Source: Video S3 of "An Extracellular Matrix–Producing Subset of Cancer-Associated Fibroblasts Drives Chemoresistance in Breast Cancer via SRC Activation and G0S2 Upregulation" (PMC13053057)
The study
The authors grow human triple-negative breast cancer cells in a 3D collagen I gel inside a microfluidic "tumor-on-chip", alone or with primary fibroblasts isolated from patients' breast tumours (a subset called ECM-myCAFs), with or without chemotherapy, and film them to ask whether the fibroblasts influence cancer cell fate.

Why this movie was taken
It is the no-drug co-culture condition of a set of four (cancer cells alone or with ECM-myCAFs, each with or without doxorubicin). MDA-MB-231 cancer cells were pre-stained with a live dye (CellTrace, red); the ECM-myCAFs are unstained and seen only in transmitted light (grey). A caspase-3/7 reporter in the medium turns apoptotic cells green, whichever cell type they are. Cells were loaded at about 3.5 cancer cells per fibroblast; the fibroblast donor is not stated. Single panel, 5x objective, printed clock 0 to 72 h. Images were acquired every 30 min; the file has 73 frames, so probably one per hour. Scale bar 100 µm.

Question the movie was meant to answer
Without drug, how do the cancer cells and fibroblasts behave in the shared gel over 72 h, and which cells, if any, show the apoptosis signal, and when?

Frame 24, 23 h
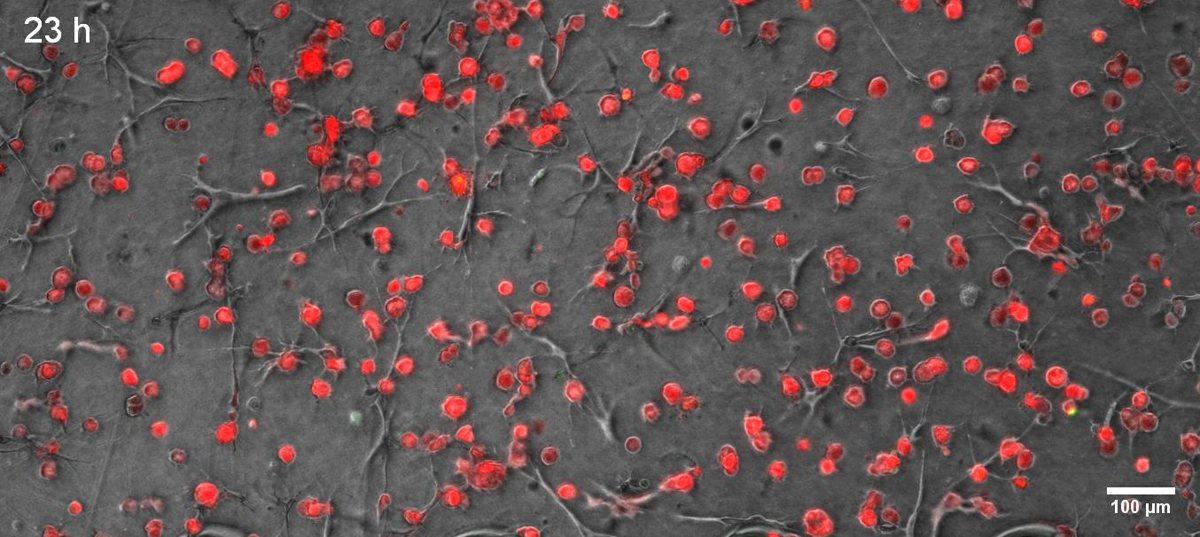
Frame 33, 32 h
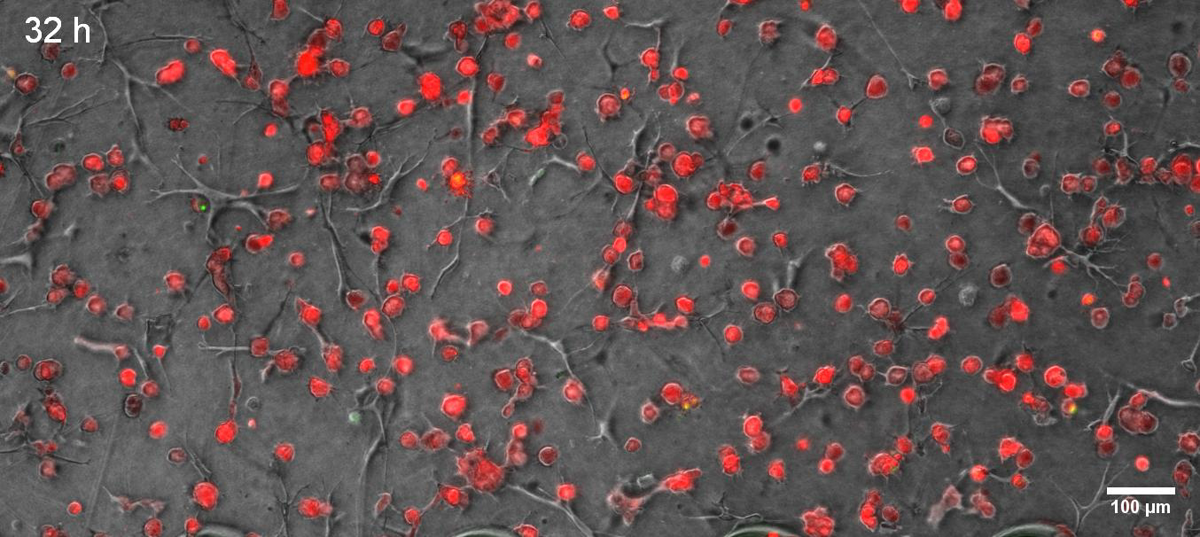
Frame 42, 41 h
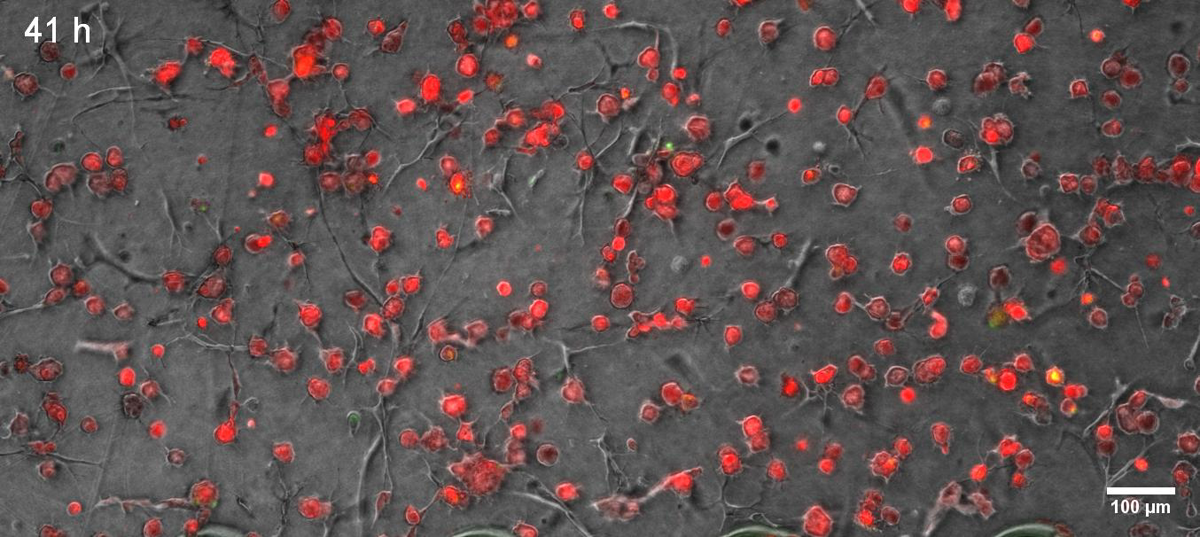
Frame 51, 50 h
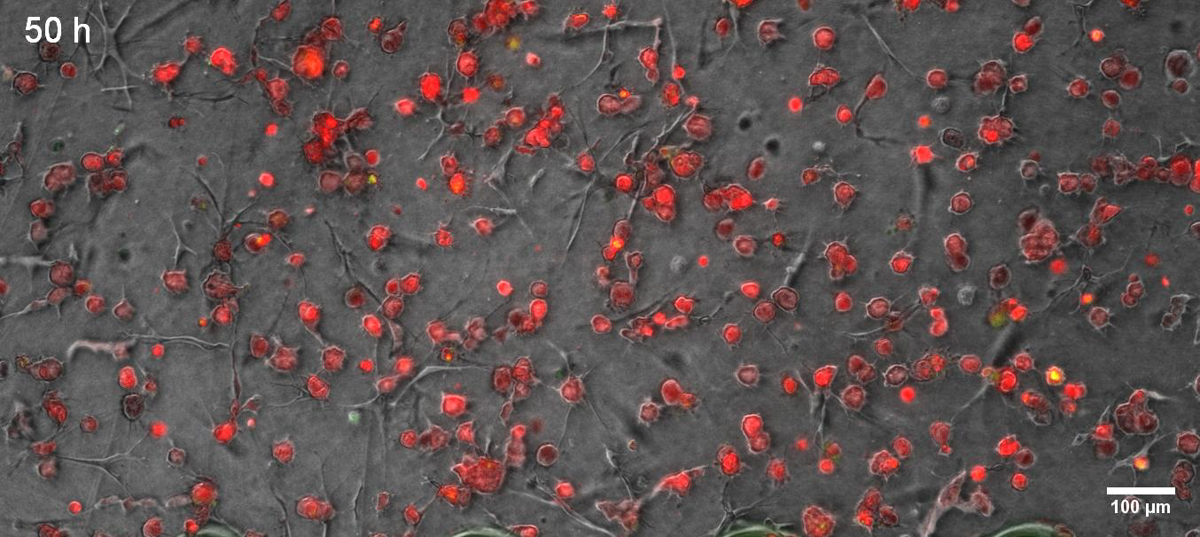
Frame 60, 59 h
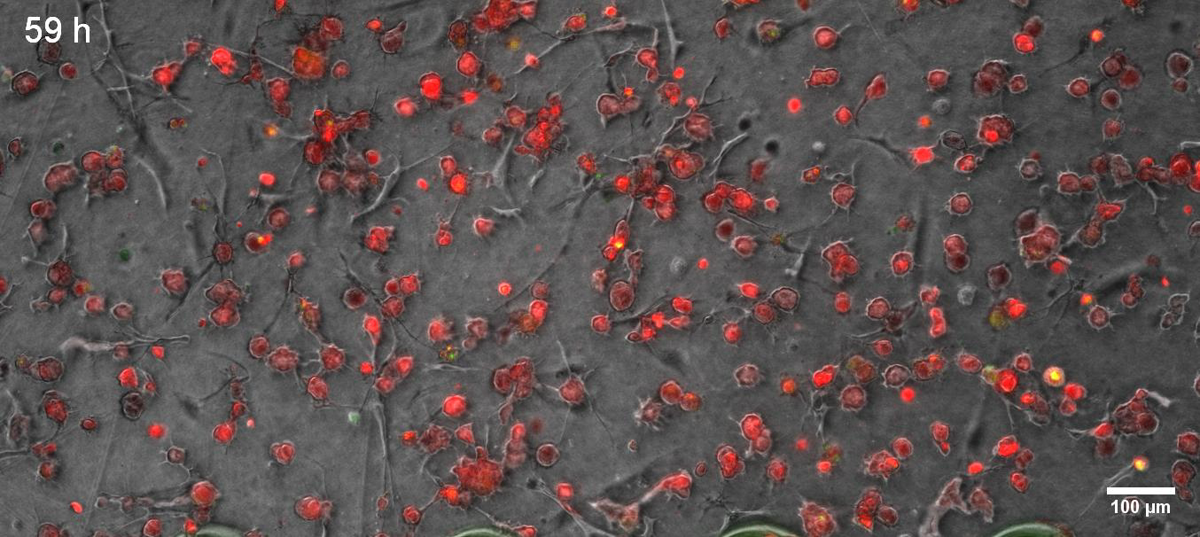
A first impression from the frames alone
One fibroblast appears to make an out-and-back trip along the same oblique path. Seen: a branched fibroblast lies right of the cluster at 23-32 h, shifts up and right through 34-41 h, reshapes beneath labelled cells near the top at 43-50 h, then stretches back down-left at 51-58 h and is beside the cluster again by 59-61 h. Its axis at 34-39 h closely matches that at 53-57 h. The notes describe only pieces of this. Known: fibroblasts align and remodel collagen, and cells follow aligned fibres. Inference: it may be reusing a track it made, shuttling between two anchoring groups of cancer cells. Identity is inferred from frames about 2 h apart.

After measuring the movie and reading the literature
One fibroblast retraces its path through collagen
One fibroblast crawls about a tenth of a millimetre through collagen, stays some hours among cancer cells, then goes back along almost exactly the same line; one fibroblast in a second film also goes out and comes back, and what guides them is not known.

What guides the return is not tested: collagen was not imaged, tracks were not compared with randomised ones, and obstacles were not modelled. What is seen is the trip itself.

In this untreated co-culture the labelled cancer cells hardly move while unlabelled fibroblasts crawl between them. The first reader suspected, from frames about 2 h apart, that one fibroblast went out and came back along one oblique path. At the full hourly rate this holds for that one cell. From frame 34 to 64 it is alone on the path and can be followed. It leaves the side of a cancer-cell cluster, draws its rear up-right, sits compact under other labelled cells for about six hours, then sends a process down-left, stretches and slides back. It moves about 84 µm out and 97 µm back. At its closest, frames 53-58, the return line is a median 1.5 µm from the outbound one; it is looser, 3-8 px, earlier and later. Between passes the path is as blank as before the cell came. Drift is at most 2.3 px. A second cell passing under the labelled group is unlikely but not excluded.

Is it a curiosity of one cell? A search for places left for at least eight hours and then reoccupied found 13 clusters in S3, the reported cell among them, 5 in the doxorubicin co-culture S4 and none in the cancer-only S1. The new occupant had the old orientation in 70% of pixels against 28% for nearby events in S3, and 64% against 34% in S4. I checked 4 of the 18 clusters: 2 are out-and-back trips (the reported cell and one in S4), 1 is of unknown identity, 1 was rejected. Against a general claim, simple refilling rates were as raised in S1, which has no fibroblasts, so they show nothing specific. How common such trips are is unknown.

A self-made track, a fibre already there, a retraction fibre, or a narrow route between cancer cells all remain open. 'A track it made' is unproven, and 'shuttling between two anchoring groups' is only geometry.

The paper measures fibroblast contacts, distance and coverage in the first 8 h and fibroblast death; in the passages and Figs 2-4 I saw no trajectories or path reuse. Path retrieval by footprints is known for MDCK cells on patterns (PMC8257581) and back-and-forth motion for fibroblasts in cell-derived matrix (PMC9395190). New here is one measured example in patient fibroblasts in 3D collagen.

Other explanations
1) Two different fibroblasts, about 8%. Against: hourly continuity; at f44-51 a short lower-left process stays visible and re-extends from the same place. For: a thin upward process at about (445,60), f45-53, could belong to a second cell hidden under labelled cells.
2) Guide is a pre-existing collagen fibre or gel flaw, about 30%. For: fits all data; faint straight vertical lines exist in this gel and a fibroblast lies on one near x=470. Against: no visible line on the oblique path at f5-15, but transmitted light at 5x would miss fibres.
3) A thin rear process or retraction fibre stayed on the path and the cell slid back along it, about 15% (a form of self-made guide). For: it reverses without turning. Against: ridge signal falls to the empty-gel level f46-50; a sub-resolution fibre cannot be excluded.
4) No lasting guide: reversal, perhaps contact-triggered at the hub, in a field with few free routes between cancer cells, about 30%. For: cancer cells flank the path; obstacles were not modelled. Against: 1 px overlap at f53-58, closer than an open route would require.
5) Display, drift or focus artefact: excluded for this cell by checks.

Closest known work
Nearest, opened: PMC8257581, Cell migration guided by long-lived spatial memory. MDCK cells on 1D/2D patterns oscillate beyond their own length, reverse at the edge of visited ground and retrieve their path via footprints with fibronectin and laminin. Same: reversal and retracing. Differs: epithelial cells on flat patterns, footprint shown by experiment. Left as new here: one measured example (and one by eye) in patient breast fibroblasts in 3D collagen, without mechanism.
PMC9395190, opened in passages: 3T3 fibroblasts in cell-derived matrix; some 'moved back and forth along a constant central position'; cytoplasts oscillate. Differs: minutes, non-migrating; no long excursion or overlap measure in the passages read.
PMC8956187, opened in passages: single HT-1080 cells align collagen and so persist. Differs: forward persistence, 4 h tracks; no return trip in the passages read.
PMC10431708 (abstract only): migrating fibroblasts leave membranous tracks that guide cancer cells.
PMC6342997 (abstract only): cancer cells migrate on fibroblast protrusions in collagen.
Other searches showed no CAF round trip in 3D collagen in titles and abstract openings.

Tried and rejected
Looser reuse test (gap 6 h, no elongation filter): 66% vs 26% in S3, 71% vs 23% in S4, but it can count cell halos; replaced by the strict test with S1 as control. The control itself gave a refilling contrast (29.6% vs 2.8%; 18.1% vs 1.3%) and 52% vs 0% orientation on 23 px, so refilling rates are not used as proof. Tip extraction at a fixed threshold failed and was not used. No visible residual track after the cell left. Cluster (435,374) shows a like-shaped fibroblast on nearly the same line 30 h later, identity unknown; cluster (156,182) includes out-of-focus shadow; neither counted. The other 14 of 18 clusters were not inspected. A check gave no output and was repeated as a check.

